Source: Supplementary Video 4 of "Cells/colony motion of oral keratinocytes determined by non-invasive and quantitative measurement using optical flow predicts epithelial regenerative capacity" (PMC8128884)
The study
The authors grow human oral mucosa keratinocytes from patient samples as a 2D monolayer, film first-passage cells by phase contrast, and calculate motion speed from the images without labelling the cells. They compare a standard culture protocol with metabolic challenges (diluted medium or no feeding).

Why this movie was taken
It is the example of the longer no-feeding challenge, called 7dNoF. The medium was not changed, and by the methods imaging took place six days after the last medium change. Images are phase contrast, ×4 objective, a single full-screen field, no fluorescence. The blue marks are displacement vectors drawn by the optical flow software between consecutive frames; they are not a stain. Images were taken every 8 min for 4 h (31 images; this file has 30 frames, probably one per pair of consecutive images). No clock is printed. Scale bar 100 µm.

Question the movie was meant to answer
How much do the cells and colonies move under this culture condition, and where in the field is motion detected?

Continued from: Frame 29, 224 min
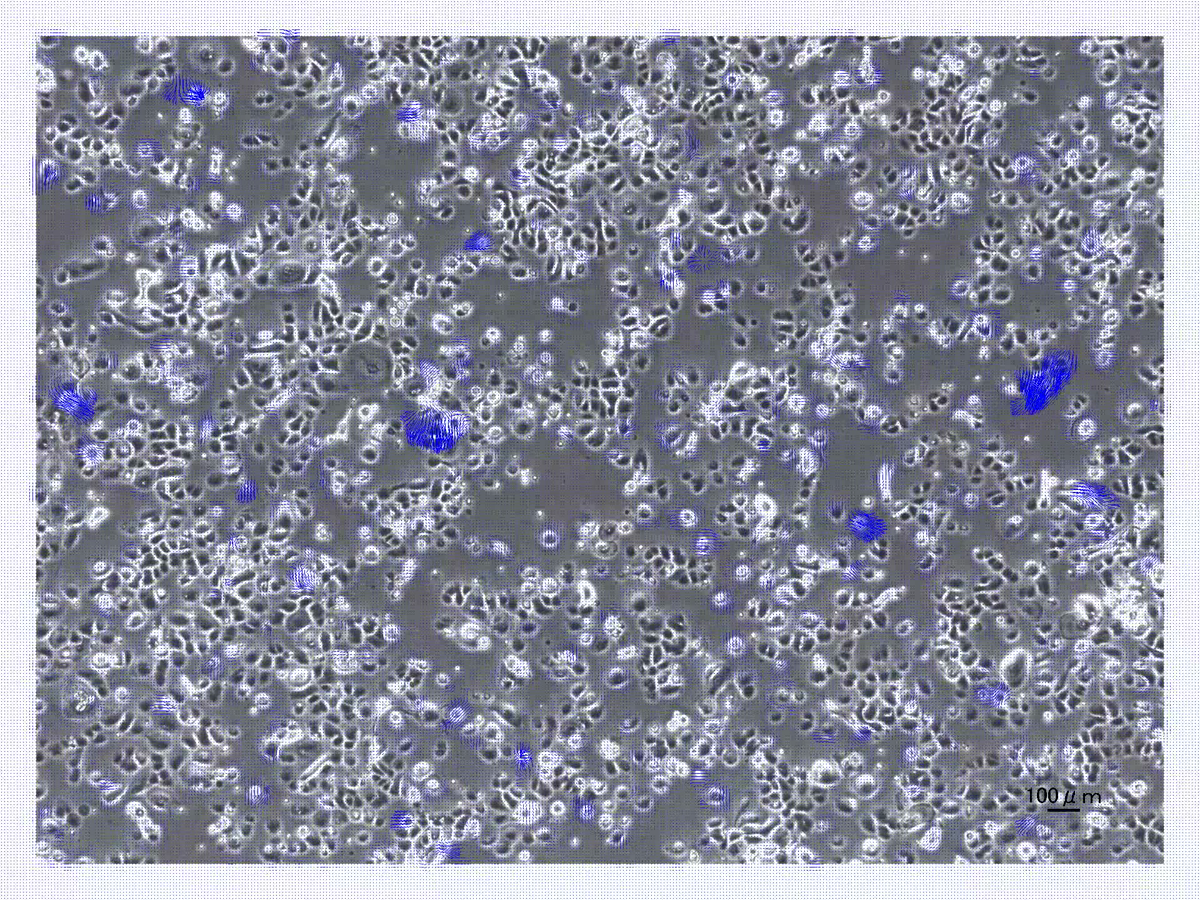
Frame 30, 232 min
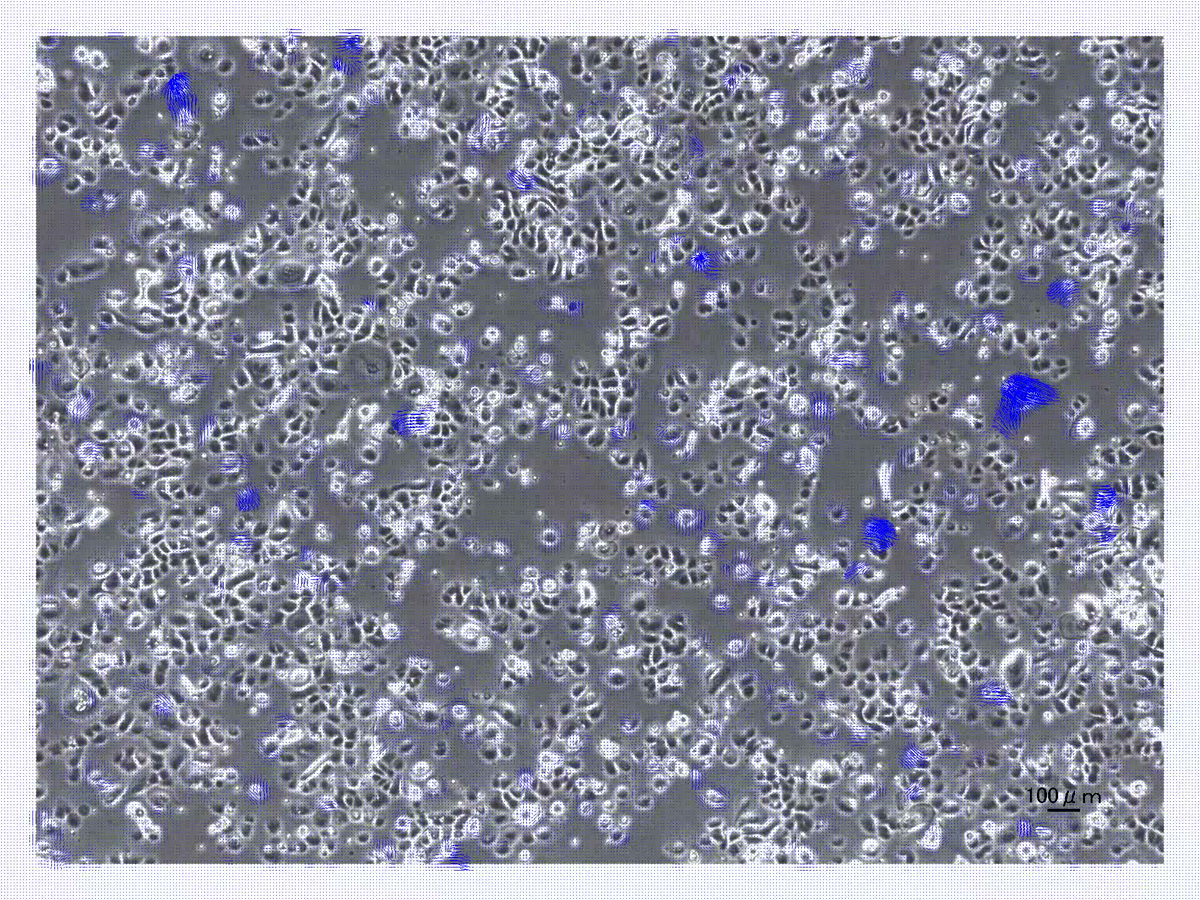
The packed keratinocytes end the movie still anchored, while loosely held cells keep moving. The large rounded cell that lay against the column of attached cells beside the central gap is now on the column's far side, about 130 µm further on, and the column beneath its path is intact. A cell crossing attached neighbours in 8 min without disturbing them is probably riding above them with little adhesion.

In the right-hand gap, the strong motion does not continue rightward: its centre shifts back by roughly 90 µm, and the vectors now form two arms at an angle. Steady drift is therefore less convincing; a loose cell moving to and fro, perhaps on a tether, fits better, though its position is hidden beneath the vectors. Near the spindle-shaped cell, motion around the rounded cell stays strong and moves about 50 µm while the spindle stays put, so slow rolling or crawling is likely. The upper-left burst strengthens and turns, whereas the left-edge burst weakens.

Motility thus persists without feeding, in scattered cells rather than advancing colonies, over about a third less of the field than at 0 min. Stable contacts and adhesion probably hold the rest, but starvation's contribution needs the fed cultures for comparison.

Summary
Human oral keratinocytes hold a patchy monolayer through substrate adhesion and neighbour contacts, and in keratinocytes generally actin and myosin drive crawling. Here, six days after the last medium change, the two behaviours are unevenly shared. Most cells shift only about 3 µm in 32 min, and bare substrate stays near 15% of the field from 0 to 232 min, so no colony advances as a sheet. Strong motion appears in scattered patches, often around rounded cells at gap margins, which are probably weakly attached.

These patches flare and fade while the overall level falls. Detectable motion covers about 14% of the field at 0 min, 11% at 64 min and under 10% at 128 min, then levels off near 9–10% to 232 min. Loose cells still travel: a large rounded cell beside the central gap leaves its margin after 168 min and is on the far side of an undisturbed column of attached cells by 232 min, and another crosses bare space in the right-hand gap from 192 to 224 min. Such speeds fit rolling, drifting or tethered movement better than steady crawling.

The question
The movie answers where motion is detected: small, scattered sites at gap margins, within gaps and around loose cells, with mostly short vectors over packed colonies (0, 64, 128, 192 and 232 min). Colonies show little net displacement at their outlines, although cells within them rearrange slowly over the four hours.

It also gives a rough amount. By the same measurement, typical cell displacement in 32 min is about 3 µm here, about 10 µm in the companion four-day no-feeding movie and at least 28 µm in the study's representative movie, whose feeding condition its caption does not state. Isolated cells in that last, unprocessed recording move at about 1.7 µm/min, whereas most here move too little to measure. The order fits motility falling as feeding is withheld. In other work, removing EGF slows oral keratinocytes (PMC10392064) and blocking glycolysis slows epidermal keratinocyte colonies (PMC6904747). These are single fields, however, and this one is also more crowded, so density or donor could contribute. The vectors carry no speed scale, and drifting cells register like crawling ones, so patch size overstates active migration.

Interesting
1. One upper-left site is active at 64, 128, 192 and 232 min within a few tens of micrometres, while its vectors change direction. A cell pivoting on residual adhesions could explain this; blebbing is an alternative. Recurrence is clear, the mechanism uncertain. Faster, higher-magnification imaging with membrane and paxillin labels would test it.

2. An island beside the upper right of the central gap changes from loosely arranged, elongated cells at 0 min to a tighter cobblestone by 192–232 min. Cell patterns elsewhere also match well over 32 min but poorly over the whole movie, so slow rearrangement is widespread below the threshold of conspicuous vectors. The change is visible; junctional tightening as its cause is a guess. Segmentation, E-cadherin imaging and calcium chelation would test it.

3. The culture becomes quieter by about a third in the first two hours. Stage drift stays below half a micrometre-scale cell shift and image sharpness is nearly steady, and the four-day no-feeding and representative movies do not quieten, so a general imaging effect is unlikely. Cells may be exhausting their reserves, or settling after handling that affected this dish more. My confidence in the decline is moderate to high, in its cause low. Refeeding during imaging, longer equilibration and ATP or viability dyes would separate these.

